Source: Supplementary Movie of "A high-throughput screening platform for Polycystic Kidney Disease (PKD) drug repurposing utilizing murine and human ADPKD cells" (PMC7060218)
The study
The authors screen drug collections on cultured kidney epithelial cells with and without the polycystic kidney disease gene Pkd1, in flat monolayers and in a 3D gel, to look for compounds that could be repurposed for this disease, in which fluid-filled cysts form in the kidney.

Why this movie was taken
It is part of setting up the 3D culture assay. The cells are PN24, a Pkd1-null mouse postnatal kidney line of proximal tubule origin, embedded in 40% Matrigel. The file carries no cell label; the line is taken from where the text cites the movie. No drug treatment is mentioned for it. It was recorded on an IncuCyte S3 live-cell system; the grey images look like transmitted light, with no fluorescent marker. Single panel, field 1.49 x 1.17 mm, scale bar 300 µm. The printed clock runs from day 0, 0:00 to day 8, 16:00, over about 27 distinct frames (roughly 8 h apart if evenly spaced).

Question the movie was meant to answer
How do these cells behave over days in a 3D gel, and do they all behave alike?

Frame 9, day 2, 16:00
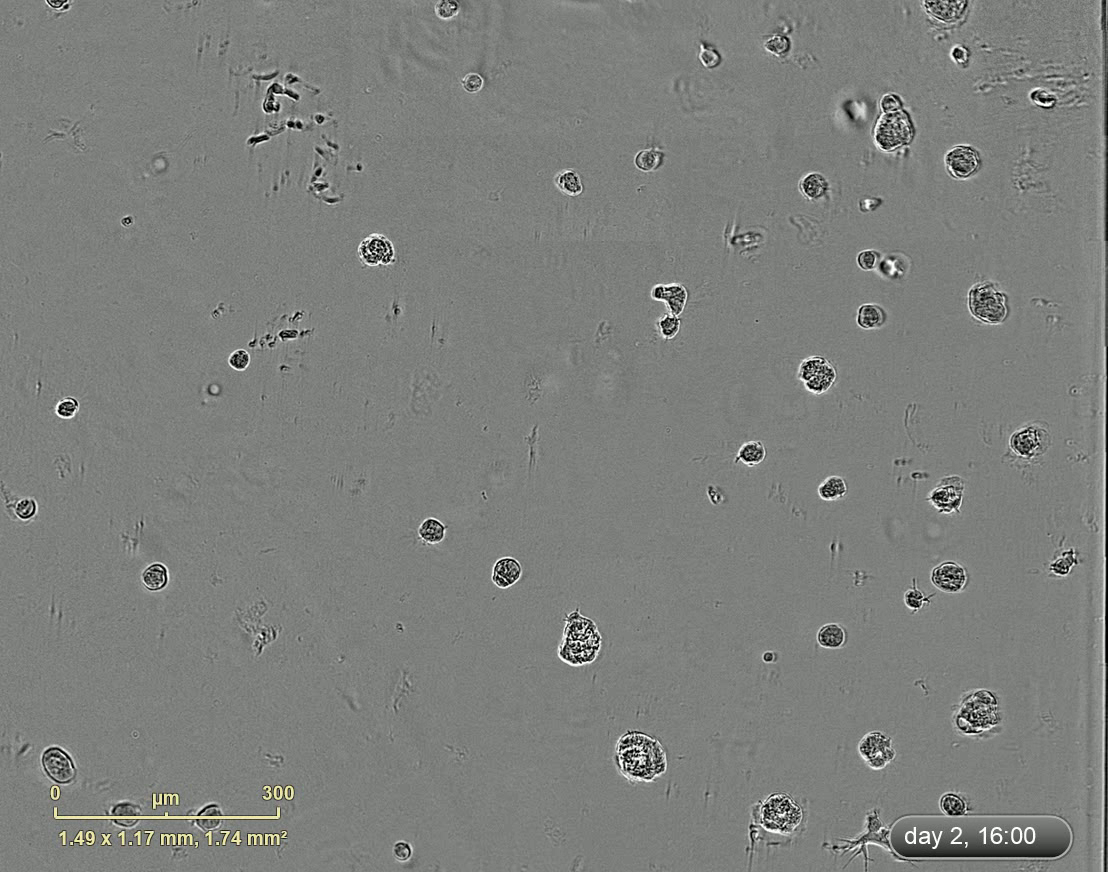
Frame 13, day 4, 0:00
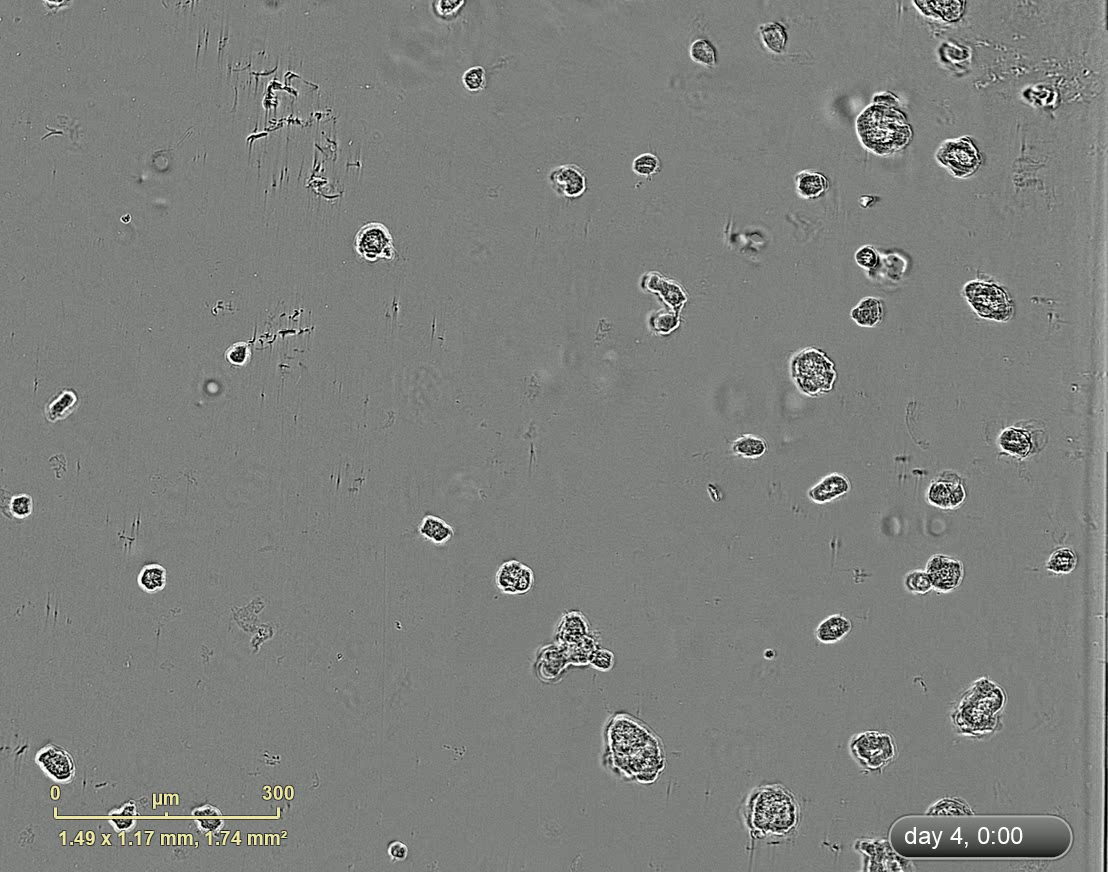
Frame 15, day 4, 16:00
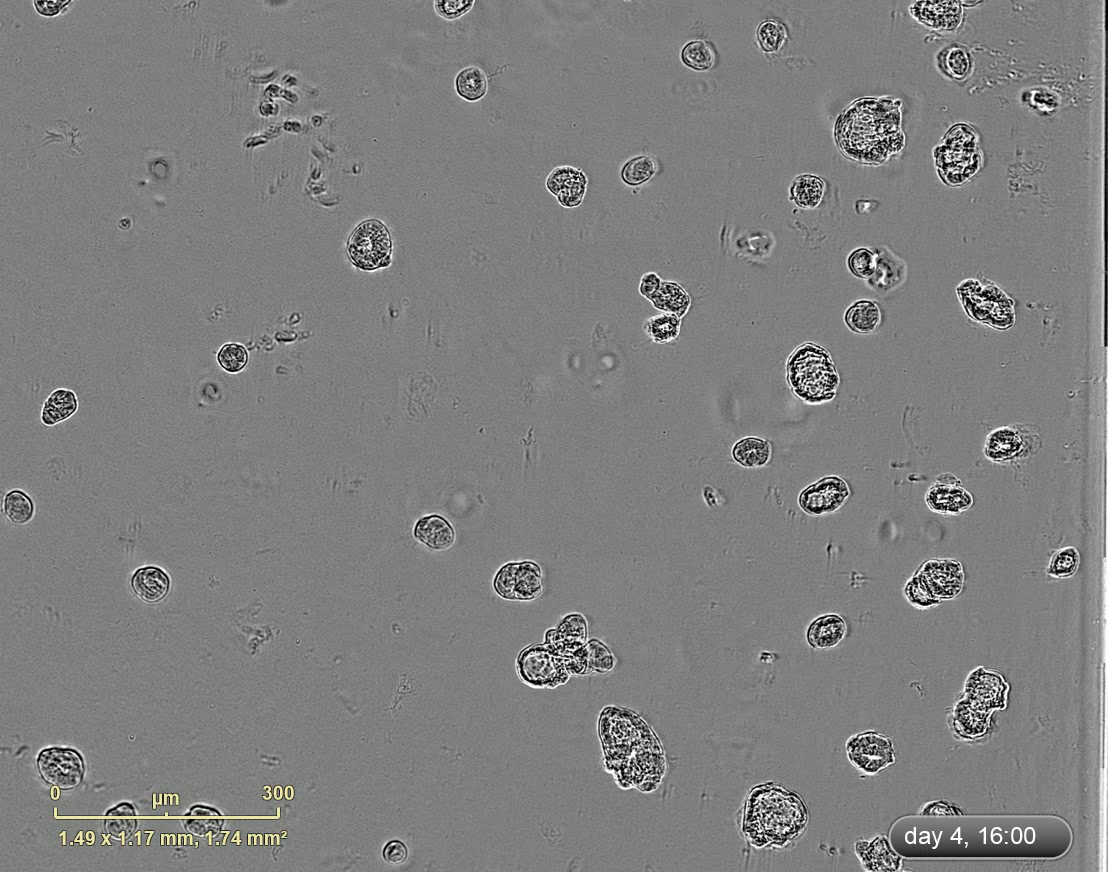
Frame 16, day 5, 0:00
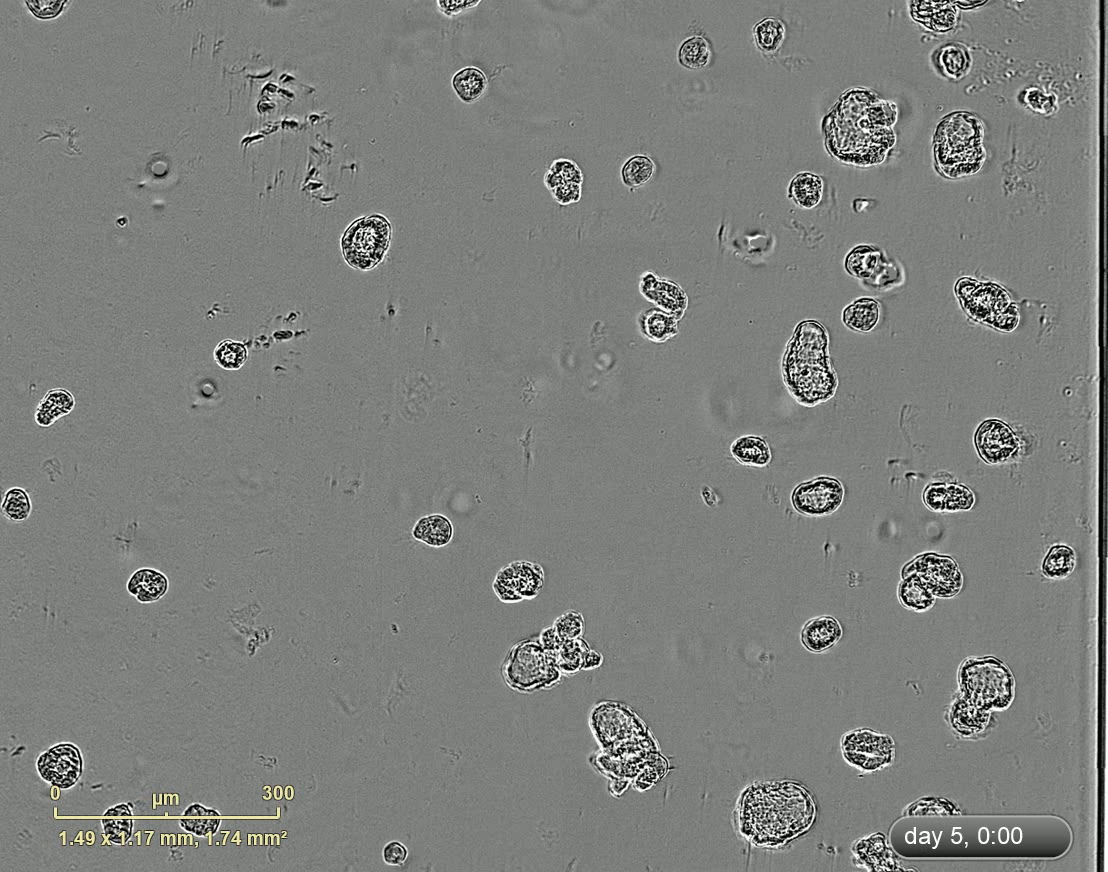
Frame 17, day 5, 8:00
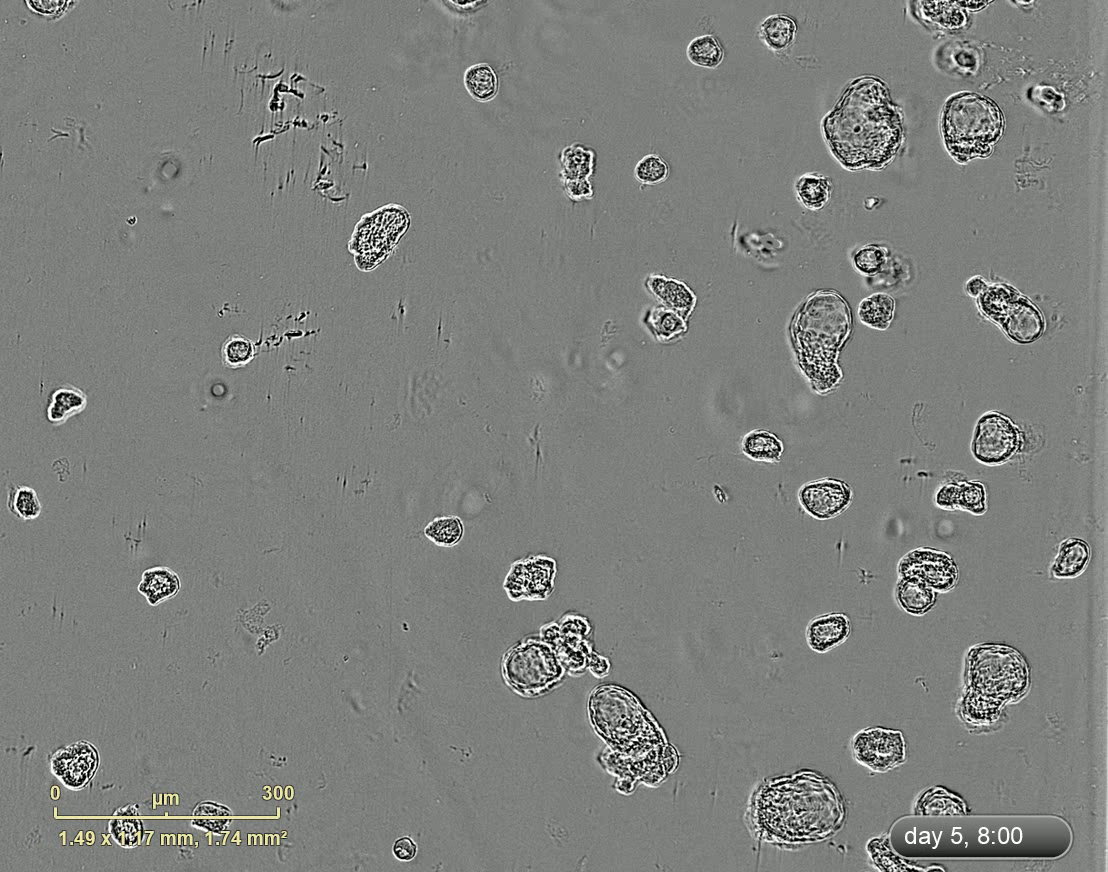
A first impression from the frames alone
The small latecomer seems to become the cyst while its larger partner stays granular and dwindles. Seen: a small founder, spiky at frame 9, contacts a larger smooth spheroid by frames 10-11 and stays as a distinct lower-left body through frames 13-16. From frame 17 the lower, satellite-side lobe becomes round, pale and double-contoured and widens to over 100 µm by frame 24. The originally larger body remains granular and beaded and becomes smaller in outline. Inference: initial size did not decide which partner inflated. The satellite may have sealed a lumen first, recruited cells from its partner, or carried a faster-secreting lineage. Passive fluid transfer between connected lumens would normally be expected to favour the larger one, so it would not easily explain this. Identity through frames 15-16 is the weak point because the bodies overlap.

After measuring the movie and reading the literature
The smaller of two joined colonies becomes the cyst
In one joined pair of kidney colonies, the partner that began about three times smaller in outline swelled into the cyst while the larger stayed grainy; this happened in two of the three joined pairs found, and the movie cannot show why.

The reversal is real in this pair, and no cause can be established from the movie. The test I could run for a cause, whether an early pale centre predicts swelling, came out against a general rule: no consistent lead in a second pair, and no relation in 15 tracked bodies. Tests for lineage, transfer or a lobe swap need labels or finer time-lapse and cannot be run here.

What is seen: on day 0 the satellite looks like a single round cell and its partner like a clump. They touch by frames 10-11, when the satellite has roughly a third of its partner's projected area. It draws level at frames 19-21 and is 3.5 times larger at frame 24, near 115 um wide. At frames 15-16, the reader's weak point, the lower-left body moves little relative to a fixed mark. A swap is unlikely but not excluded.

The larger partner does not dwindle from the start. It grows about 2.5-fold to frame 20; its outline then falls, mostly in one 8 h step, and part of it may be hidden.

Of three joined pairs found by eye, two show the reversal and one does not. That is no rule, and chance is not rejected. At least two other bodies, with no late satellite, also split into a swelling lobe and a grainy remainder. The modest conclusion is that, in this field, composites can inflate in one part and size at contact does not fix which.

In this one pair the satellite has the stronger pale centre at frames 13-16, before it overtakes. It fits MDCK work in which fewer founder cells reach a single lumen sooner, but it is one pair and one focal plane. Being small is no general advantage: among 15 bodies, larger ones stayed larger (Spearman 0.71) and fold growth was unrelated to size. The paper's own seeding series shows larger average cysts at higher seeding.

Transfer remains a hint. The satellite's 10-fold growth exceeds every tracked body, yet the pair together grows an ordinary 4.3-fold. In the second pair the partner did not shrink. Passive flow would favour the larger lumen, but unequal pumping can reverse that in theory.

The paper reports that some bodies swell and others stay aggregates, citing this movie, and shows swollen lobes on clumps. I found no account of joined founders. Two-colour founders with a lumen marker, imaged in 3D every 30-60 min, would decide.

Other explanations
1. Cells or fluid passing from L to S (about 30% that it contributes). For: S grows 10.3-fold f9-f21, above the 0.8-7.1 range of tracked bodies, while S+L grow 4.3-fold, the tracked median (hand outlines against automatic masks). Against: no label, overlap may hide L, area is not cell number, and in the second pair the upper body grows 1319 to 2046 um2 from f9 to f27 with no comparable loss.
2. Stable founder difference (about 25%). For: heritable MDCK cyst and mass clones (PMC2644975). Against: L makes a transient ring-like lobe at f18-20; single bodies show both fates. Needs labelled founders; cannot be run.
3. Lobes swapped or mis-tracked at f15-16 (about 10%). Against: near-continuous position. Needs finer time-lapse; cannot be run.
4. Flow between joined lumens. Passive flow is expected from small to large; theory shows unequal pumping can reverse it (PMC8445475), so the reader's argument excludes only passive flow, and only if lumens connect, which is not seen.
5. Chance: with one of two lobes inflating, 2 of 3 is no evidence of a rule. Not rejected.

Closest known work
Nearest: PMC12238380 (opened in passages): MDCK cysts, pancreatic spheres, epiblasts; starting cell number sets the number of lumens and the time to a single one. Same: fewer founder cells give one lumen sooner. Different: single clusters of controlled number. Left as new: following two unequal, separately founded Pkd1-null colonies after contact, with the smaller one swelling in 2 of 3.
PMC8445475 (opened in passages): theory of two connected lumens with 'reversed coarsening' (smaller lumen grows) under unequal pumping. Different: theory, connected lumens.
PMC2644975 (opened in passages): MDCK cyst and mass clones from one line. Different: no joined pairs.
PMC7060218 (source, opened in passages): the same two fates, not followed in joined pairs.
PMC8666359 (opened in passages): mixed-organoid protocol noting that organoids fuse.
PMC8097322 (title and abstract only): fusion of airway organoids of different sizes into one continuous lumen.

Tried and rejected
The trilobed cluster near (575,660) as target: no late satellite joins at f9-11. 'Early pale centre predicts swelling': not supported in the second pair or in 15 bodies; my first report said the second pair was similar from its appearance, and that is withdrawn. 'Smaller founders swell more': rejected. 'Steady dwindling of the larger': it grows to f20 first. Automatic splitting of joined lobes: masks merge with neighbours from f20. Registration to scratches was unreliable in several frames.
An error in a check: its 16 tracked bodies included the second joined pair; a check removes it (n=15).

